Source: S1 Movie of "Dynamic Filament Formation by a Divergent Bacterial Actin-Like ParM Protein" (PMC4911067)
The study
The authors put the plasmid-partitioning system parMRC of the Staphylococcus aureus plasmid pSK41 into rod-shaped Escherichia coli (DH5α) to study ParM, an actin-like protein known to form filaments in vitro. ParR is a DNA-binding protein that binds the parC repeats on the plasmid.

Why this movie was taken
It shows live cells carrying two plasmids. One (pSK9026) constitutively expresses ParM fused to yellow fluorescent protein; the other (pSK7780) carries parC and makes full-length ParR, with parM reduced to its first 10 amino acids. Other movies in the set lack some of these components. The only signal is ParM-YFP fluorescence, shown in grey (brighter means more ParM-YFP). Single panel, a field of many cells on an agarose pad, mid-logarithmic phase, 100x oil objective. One image every 10 s for 5 min (31 frames), aligned to correct sample drift. No clock or scale bar is printed.

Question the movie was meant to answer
How is ParM-YFP arranged in cells that also have parC and ParR, and what, if anything, happens to that arrangement over five minutes?

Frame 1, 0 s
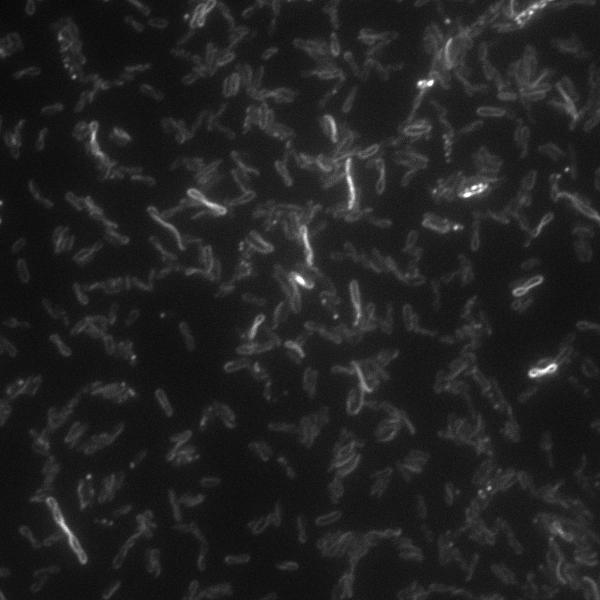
ParMRC is a three-part machine for plasmid inheritance. ParR binds the parC repeats on the plasmid, and ParM, an actin-like ATPase, polymerises. In the well-studied R1 system, ParM filaments are dynamically unstable, are stabilised by ParR–parC, and push sister plasmids apart as they lengthen. Whether pSK41 ParM works this way in living cells is less certain, and E. coli is a foreign host. Here one plasmid supplies ParM-YFP constitutively and the other supplies parC and ParR, so the movie asks whether the full set of parts arranges ParM into structures that grow, shrink or move. Neither plasmid DNA nor ParR is labelled.

At the start, most cells hold modest amounts of ParM-YFP concentrated along their edges, leaving a dimmer interior. A minority carry much more signal, as a long, slightly wavy streak running most of the cell's length, or as paired tracks that converge near mid-cell. The streaks are probably ParM filament bundles, but the converging tracks could also be peripheral protein following a division constriction. A few cells contain compact bright foci, possibly aggregates. The spread in brightness suggests uneven ParM-YFP levels between cells. One frame cannot show whether any of these structures is dynamic.

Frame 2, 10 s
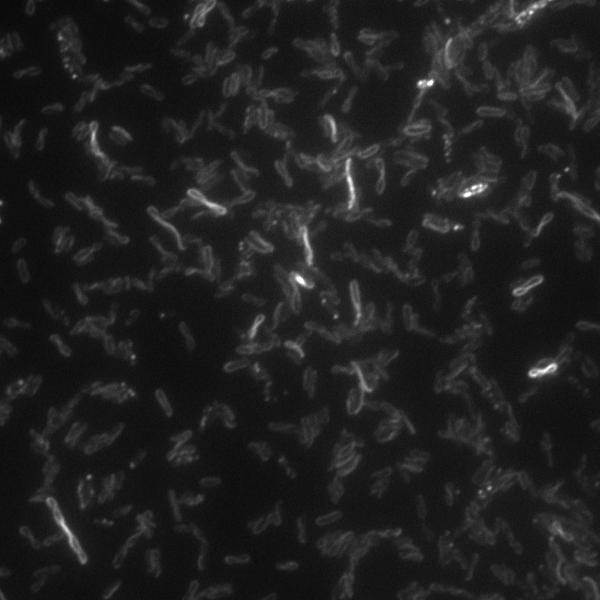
ParM-YFP is already moving inside at least one cell after 10 s. In a small isolated cell, a blurred slanted band becomes a thin strand arched along one side, while the dimmer cell body beneath it stays where it was. This is probably a ParM filament or bundle bending or reassembling; a small focus shift could have sharpened it, so one interval cannot decide. A faint spot also appears beside a hook-shaped bright strand.

Other assemblies hold. The long bright streaks keep their ends, the paired tracks still converge near mid-cell, and the compact foci stay in place. Subunits could still be exchanging within these fixed shapes.

The edge-enriched signal persists too. Free protein crosses an E. coli cell in about a second or less, so this pattern must be maintained, probably by ParM-YFP bound or assembled near the membrane, or by its partial exclusion from the nucleoid.

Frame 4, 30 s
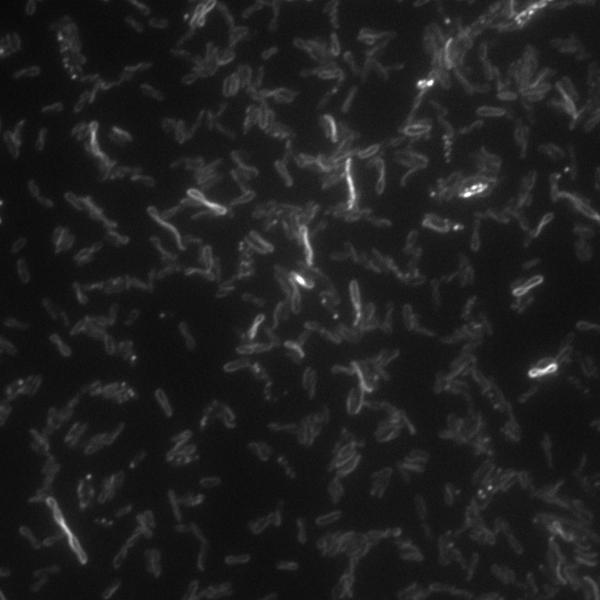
ParM-YFP is gathering into a new focus. Beside the hook-shaped strand, the spot that was barely visible at 10 s becomes distinct by 30 s, while established foci elsewhere keep their brightness. That selectivity argues against a field-wide focus change, although this cell alone could have shifted. The focus could be ParM collecting on ParR–parC, a short filament seen end-on, or an aggregate; no plasmid label separates these.

In the small isolated cell, the arched strand flattens into a slanted band while the dim cell body keeps its place. A flexible ParM strand sweeping across the cell explains this more simply than the whole cell rocking.

The beaded streak keeps both ends, the paired tracks stay pinched, and the older foci neither merge nor travel. ParM-YFP therefore seems to exist in both mobile and long-lived forms, and balanced subunit exchange within the long-lived ones would be invisible.

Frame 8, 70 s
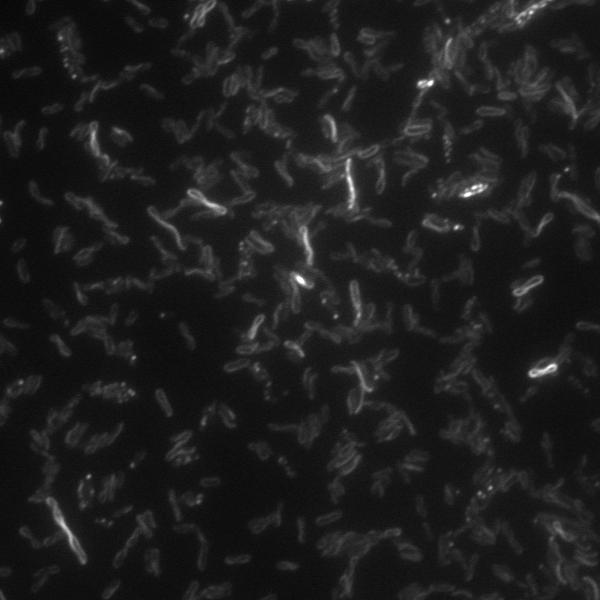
ParM-YFP rearranges visibly in several cells over these 40 s. In the small isolated cell the strand bends into a bowl by 40 s, kinks and hooks at one end by 50–60 s, then lies as a slanted band again by 70 s. The dim cell body keeps its position and size throughout, so a strand flexing or re-forming inside the cell is likelier than a tilting cell.

A bent bright streak gains a new arm: a thin arch of ParM-YFP forms past its lower end between 40 and 70 s. The new focus beside the hook-shaped strand keeps brightening. These changes could come from filament assembly, from sliding of existing filaments, or from ParR–parC capturing ParM, and shape alone cannot tell them apart.

The beaded streak and the pinched loop keep their ends, so not every assembly is equally active. Expression may contribute. ParM-YFP comes from its own constitutive plasmid, so the brightest cells may hold more than parC-bound ParR can organise, leaving some surplus bundled and slow.

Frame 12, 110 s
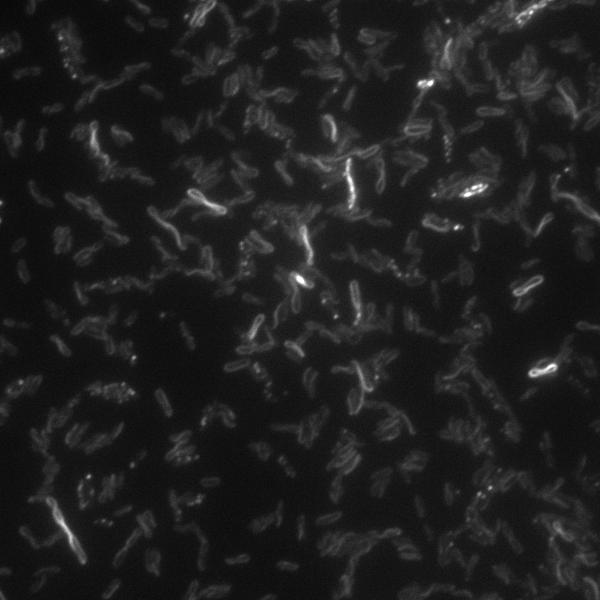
ParM-YFP keeps shifting within cells as two minutes approach. In the small isolated cell the strand kinks at 80 s, straightens into a diagonal bar at 90 s, then hooks over at one end by 110 s, still on an unmoved cell body. The change goes back and forth without steady signal loss, as expected of a strand that flexes or is continually rebuilt rather than one being destroyed.

Slower redistribution is now apparent in the bright cell with paired tracks. Its end lobes have dimmed since the start, while the shared middle holds a growing share of the signal and the cell's total hardly changes. ParM-YFP is probably moving toward mid-cell, by subunit exchange or by filaments sliding.

Some dim cells begin to lose their smooth outline: the lone slender cell becomes slightly uneven by 110 s, and a small bar-shaped cell starts to break into spots. Elsewhere the beaded streak keeps its ends, and the bright pinched loops still curve around both poles, unlike the single central spindle expected of R1 ParM.

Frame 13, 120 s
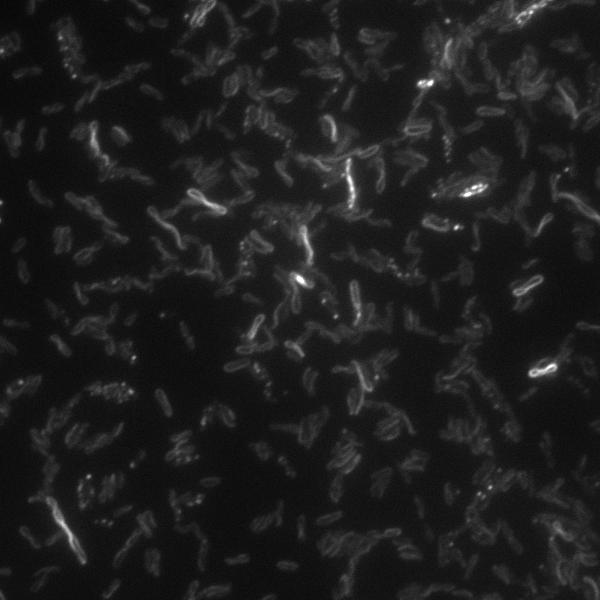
ParM-YFP swings across the small isolated cell in this single 10-s step. The strand goes from a flattened line with a hooked end to a steep arch, turning by roughly 25°, while the dim cell body keeps its place and size. A cell rolling or tilting would be expected to change its own outline too, so the moving part is most likely the ParM strand. Bending, sliding or rapid loss and regrowth of filaments could each do this within seconds.

The bar-shaped dim cell becomes more clearly spotted, which fits ParM-YFP gathering into clusters there.

The pinched loop, the beaded streak and the compact foci do not visibly move. The pinch itself does not settle what shapes the loops. *E. coli* usually takes many minutes to constrict and divide, so a division site with peripheral ParM-YFP following the narrowing envelope could look almost unchanged over this time. ParM bundles crossing or converging near mid-cell would look similar.

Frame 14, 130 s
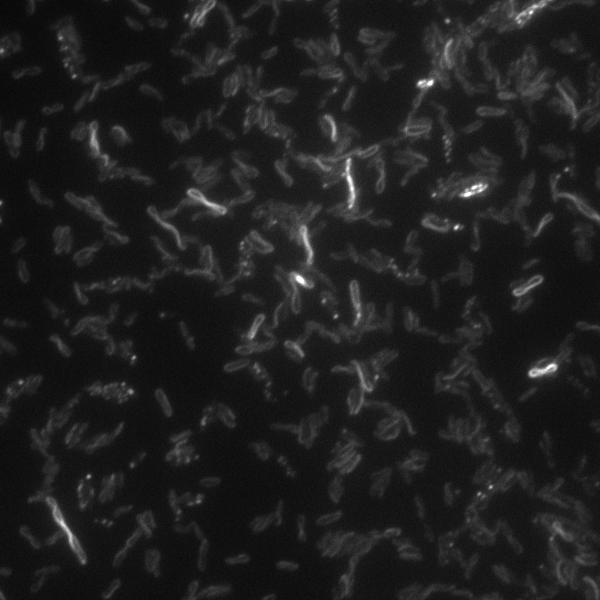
ParM-YFP largely keeps its arrangement over these 10 s. In the small isolated cell the strand stays steep and curves a little more tightly, so its large swings are intermittent. The beaded streak and the pinched loops keep their ends and outlines.

The compact foci add a constraint. In the bright cell with two beaded tracks, the spots keep their order and spacing, and the lone foci in dimmer cells also stay put, including the one that formed beside the hook-shaped strand. Small particles adrift in *E. coli* cytoplasm would usually jiggle visibly over 10 s, so these clusters are probably large, wedged between nucleoid and envelope, or attached to something fixed. They could be aggregates or ParM gathered on ParR–parC; without a plasmid label, the two cannot be separated.

Their stillness also serves as a reference. With fixed foci beside moving strands, neither drift nor a general focus change can account for the strand movements seen so far.

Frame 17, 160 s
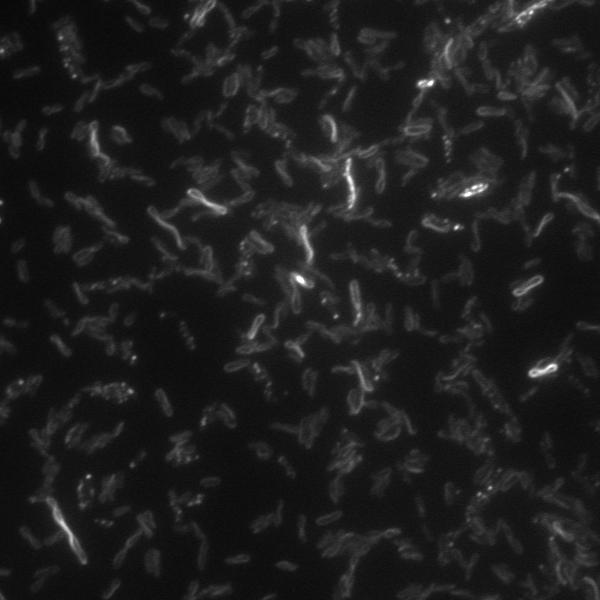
ParM-YFP gathers into discrete clusters in the lone slender cell, which goes from an uneven rod to a row of separate spots between 130 and 160 s. The cell's total signal is almost unchanged, so existing protein has probably been redistributed rather than added. The spots could be short filaments, clusters on ParR–parC or aggregates. A small change in height of this one cell could also make patches easier to see.

The bright streaks are not all fixed either. The smooth streak just below the beaded one shifts its upper part sideways while its lower part stays put, so the filament bundle is bending or being replaced along its length. In the small isolated cell the strand flattens at 150 s and is a steep hook again at 160 s, on the same cell body.

The beaded streak, the bright pinched loops and the strongest foci hold their positions through these changes.

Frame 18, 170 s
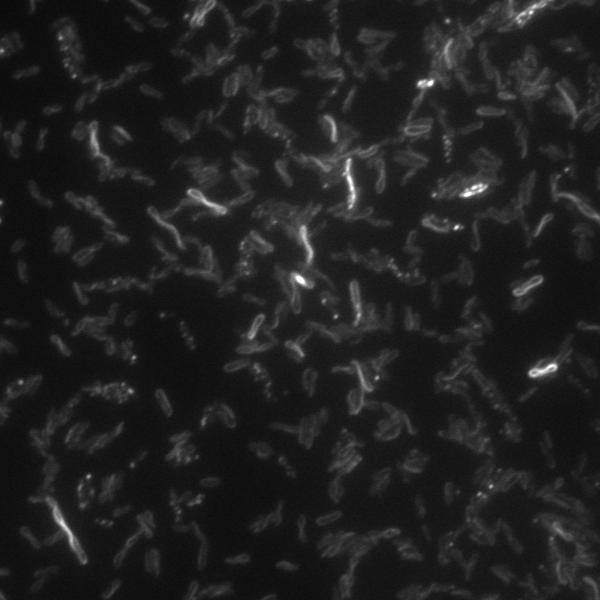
ParM-YFP changes shape again in the small isolated cell, where the steep hooked strand becomes a nearly straight diagonal bar within 10 s. The dim cell body stays put, so the strand is probably straightening or being remade between two new contact points on the envelope.

The smooth streak below the beaded one continues to shift its upper part sideways, and the focus beside the hook-shaped strand brightens further. The slender cell keeps its row of spots.

Other assemblies show no net change: the beaded streak keeps both ends, the two-track cell keeps its spot order, and the closed loops stay pinched. These could be at balance, with subunit gain matching loss, or they could be inert deposits. Only bleaching part of a streak and watching for recovery would separate the two. The moving strands show that at least some ParM-YFP in this population is not locked in place.

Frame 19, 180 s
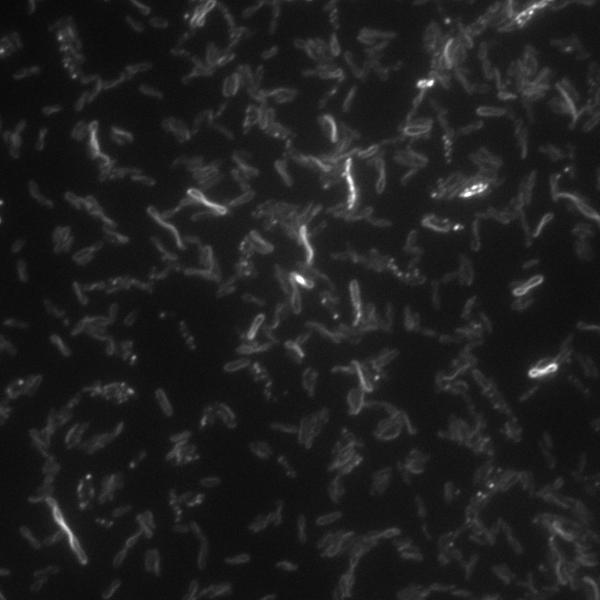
ParM-YFP swings once more in the small isolated cell: the diagonal strand rotates by about 20° to lie nearly flat across the cell within 10 s, while the cell body keeps its place. Repeated swings like this suggest a strand that is not anchored along its whole length.

A second new focus starts to form at the edge of one striped cell in a cluster, where the signal had been a smooth line. ParM-YFP is probably condensing there, though whether this marks capture by ParR–parC or aggregation cannot be seen. The upper part of the smooth streak bends a little further to the side, and the slender cell keeps its spots.

The beaded streak keeps its ends and the bright pinched loop keeps its shared track. In R1, ParM filaments are dynamically unstable (PMC3794156); no complete collapse of a bright streak like that is visible here. What shows instead is reshaping and redistribution of ParM-YFP within cells.

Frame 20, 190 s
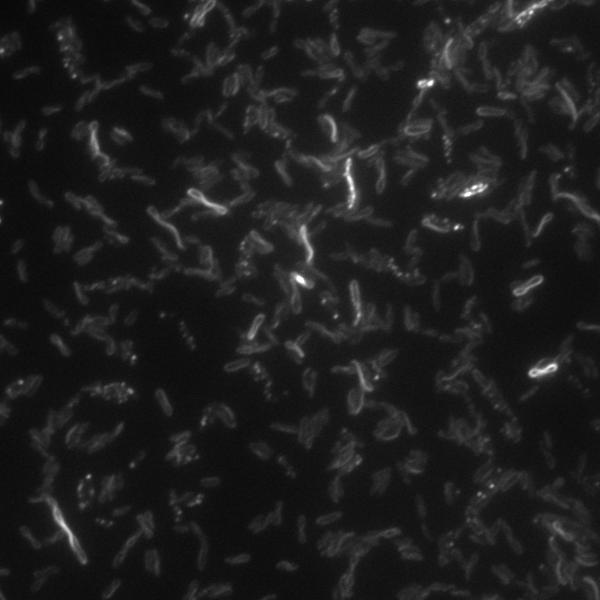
ParM-YFP goes on reshaping in the small isolated cell: the flat strand becomes a shorter, brighter diagonal bar over the same cell body. Its signal is concentrated rather than lost, so filaments have probably gathered or turned partly end-on. The new focus in the cluster of striped cells brightens slightly, and the slender cell's spots remain distinct, which favours lasting clustering there.

The short cell with the brightest central focus shows that two ParM-YFP pools can sit side by side. Its compact focus seems to share the cell with a dimmer rim, and the focus neither gains nor loses signal. A polymer in balance with its subunits could do this, with exchange in both directions cancelling out. So could an inert aggregate that has stopped recruiting protein, or a dimmer neighbour overlapping the focus.

The beaded streak and the waisted loop do not visibly change over these 10 s.

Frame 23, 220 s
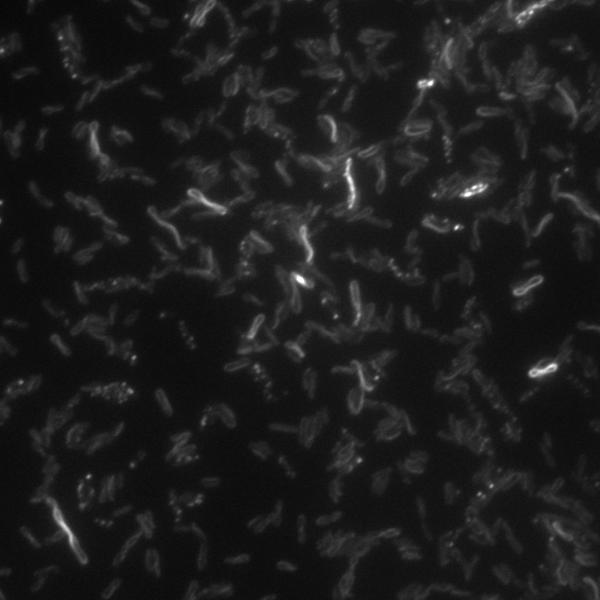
ParM-YFP is condensing in several cells. The focus at the edge of the striped cluster becomes one of the more conspicuous spots in its neighbourhood by 220 s. In a dim looped cell below one of the shorter bright rods, the outline closes up into a filled smear, so its peripheral ParM-YFP is moving out of the rim, although a focus change in that cell could contribute. The slender cell keeps its separate spots.

The strand in the small isolated cell lies straight at 200 s, arches at 210 s and is kinked at 220 s, and the thin arm below the bent streak has faded. Gains in one place and losses in another fit an active polymer better than an inert deposit.

The beaded streak keeps both ends. A single streak treadmilling in one direction would advance at one end and retreat at the other, so this is not seen, but a bundle of short or oppositely oriented filaments could still turn over inside a fixed outline.

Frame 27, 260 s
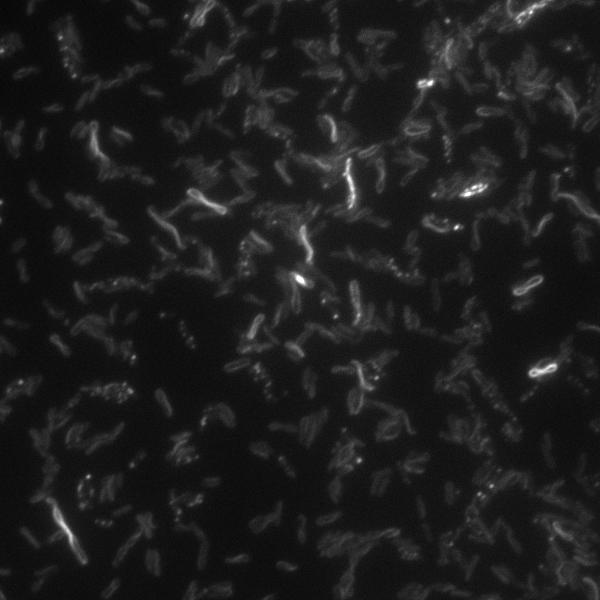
ParM-YFP gathers into a focus in two more dim cells over these 40 s. In the looped cell below the shorter bright rod, the smear that replaced its outline shows a compact bright spot at 240 s. In another dim rod, a broad signal that had filled the cell draws together at one end and leaves the rest dimmer. Because the rest of that cell dims as its spot brightens, redistribution of existing ParM-YFP explains this better than a patchy rim brought into focus. Clusters on ParR–parC, filaments packed at a pole, or stress-induced aggregates remain possible.

The smooth streak bends more strongly, with its upper part now clearly displaced to the side. In the small isolated cell the kinked strand straightens, bends at 250 s and is straight again at 260 s.

The beaded streak, the waisted loop and the older foci hold. Slow assembly that keeps pace with cell growth would be hard to see, since these cells would lengthen by only a few per cent in this time.

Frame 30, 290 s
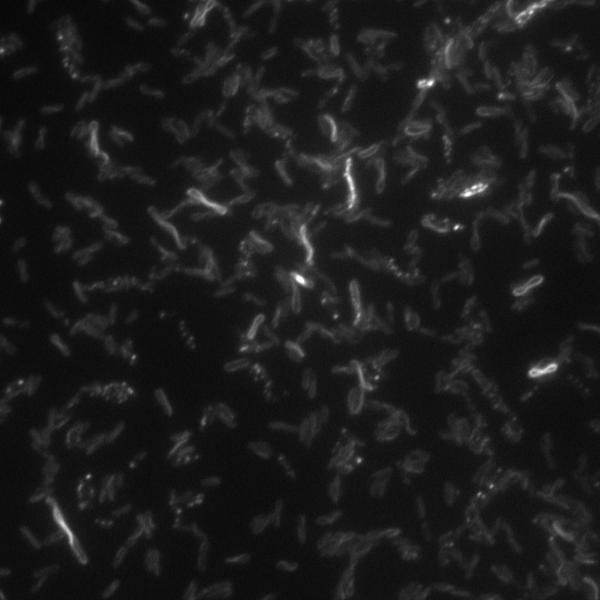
ParM-YFP keeps condensing and reshaping to 290 s. The spot in the formerly looped cell roughly doubles in contrast and its old outline is now barely recognisable. The thin arm below the bent streak, which had faded, is bright again. A structure that fades and returns in the same place is what turnover or movement of a polymer would produce, although that arm could also have left and re-entered focus. In the small isolated cell the straight strand dips in the middle at 280 s and is kinked at 290 s.

The beaded streak, the waisted loop and the brightest focus hold their positions. The population therefore contains both active and long-lived ParM-YFP, rather than a uniform set of R1-like spindles.

Two limits remain. The second plasmid's parM is cut to ten amino acids, so nearly every subunit carries YFP, with no untagged ParM to dilute any effect of the tag. Attributing the activity to ParR–parC also needs matching cells that lack them.

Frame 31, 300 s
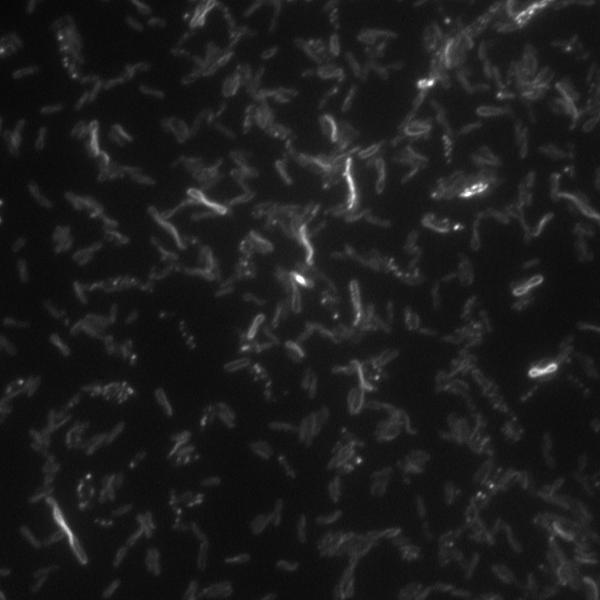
ParM-YFP is still moving as the movie ends. In the small isolated cell the kinked strand swings by about 20° to a steep diagonal over the last 10 s, on a cell body that has kept its place and size for the whole sequence.

The slower changes have accumulated. The smooth streak now has a stronger S-bend than at the start. The bright paired-track cell holds about 70% of its ParM-YFP in its middle, up from about 62%, with almost the same total. The foci that formed in dim cells remain, as do the slender cell's spots.

The beaded streak keeps its ends, the waisted loop stays closed and pinched, and the brightest focus has not moved. The active strands and these persistent forms may reflect different amounts of ParM-YFP relative to ParR–parC, or some may be surplus tagged protein. No round of R1-like pole-to-pole elongation and complete collapse is evident. Without labelled plasmids, the movie cannot say whether any of this moves DNA.

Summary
ParMRC normally works as a unit: ParR binds plasmid parC, ParM polymerises, and in the R1 system the filaments push plasmids apart (PMC3794156). Here ParM-YFP forms rims, curved strands, loops and foci, and many of them change within minutes. In the small isolated cell a bright strand arches, kinks, straightens and swings, by about 25° between 110 and 120 s, while the dim cell body keeps its place and size. The smooth streak gains a stronger S-bend, most clearly after 160 s. In the paired-track cell the middle's share of ParM-YFP rises from about 62% to 70% with a nearly constant total.

New foci form and persist: beside the hook-shaped strand by 30 s, in the striped cluster from 180 s, and in two dim cells from about 240 s. The slender cell turns from smooth to spotted by 160 s. The beaded streak, the waisted loop and the brightest focus barely change. My first reading of a static system, with cells tilting, does not hold.

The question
ParM-YFP lies mainly along the cell periphery, with strands, loops or foci in brighter cells, and it is dynamic in many cells over five minutes. The answer is clear for changing shape: compare 110, 120, 170, 180 and 300 s in the isolated cell. In matching cells of the study lacking ParR and parC, or only ParR, mostly straight bundles stay almost unchanged over the same time and strong new foci are absent, so ParR is implicated in the activity and ParR–parC probably acts together. This movie alone does not show whether the changes come from subunit turnover, sliding or bending, or whether plasmids move. Companion bleaching movies favour turnover: bleached stretches stay dark without ParR and parC, whereas with them a strand goes on changing shape.

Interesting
1. A ParM-YFP strand swings within 10 s inside a cell whose body stays still. It may be growing and shrinking, sliding, or bending between attachment points. Sure of the movement, unsure of the mechanism. Test with faster imaging, labelled parC plasmid, partial bleaching and an ATPase-defective ParM.

2. Dim cells gather smooth ParM-YFP into lasting foci, sometimes as the rest of the cell dims. This could be capture by ParR–parC, or aggregation under light or pad stress. Fairly sure of the change, unsure of its cause. Test with labelled plasmid, z-stacks, lower light doses and viability dyes.

3. Active strands and almost fixed streaks or loops share one field. The ratio of ParM-YFP to ParR–parC may decide which forms, or some bright bodies may be surplus bundles. Moderately sure of the contrast, unsure of its basis. Test by titrating expression, mixing in untagged ParM, and bleaching both kinds of structure.

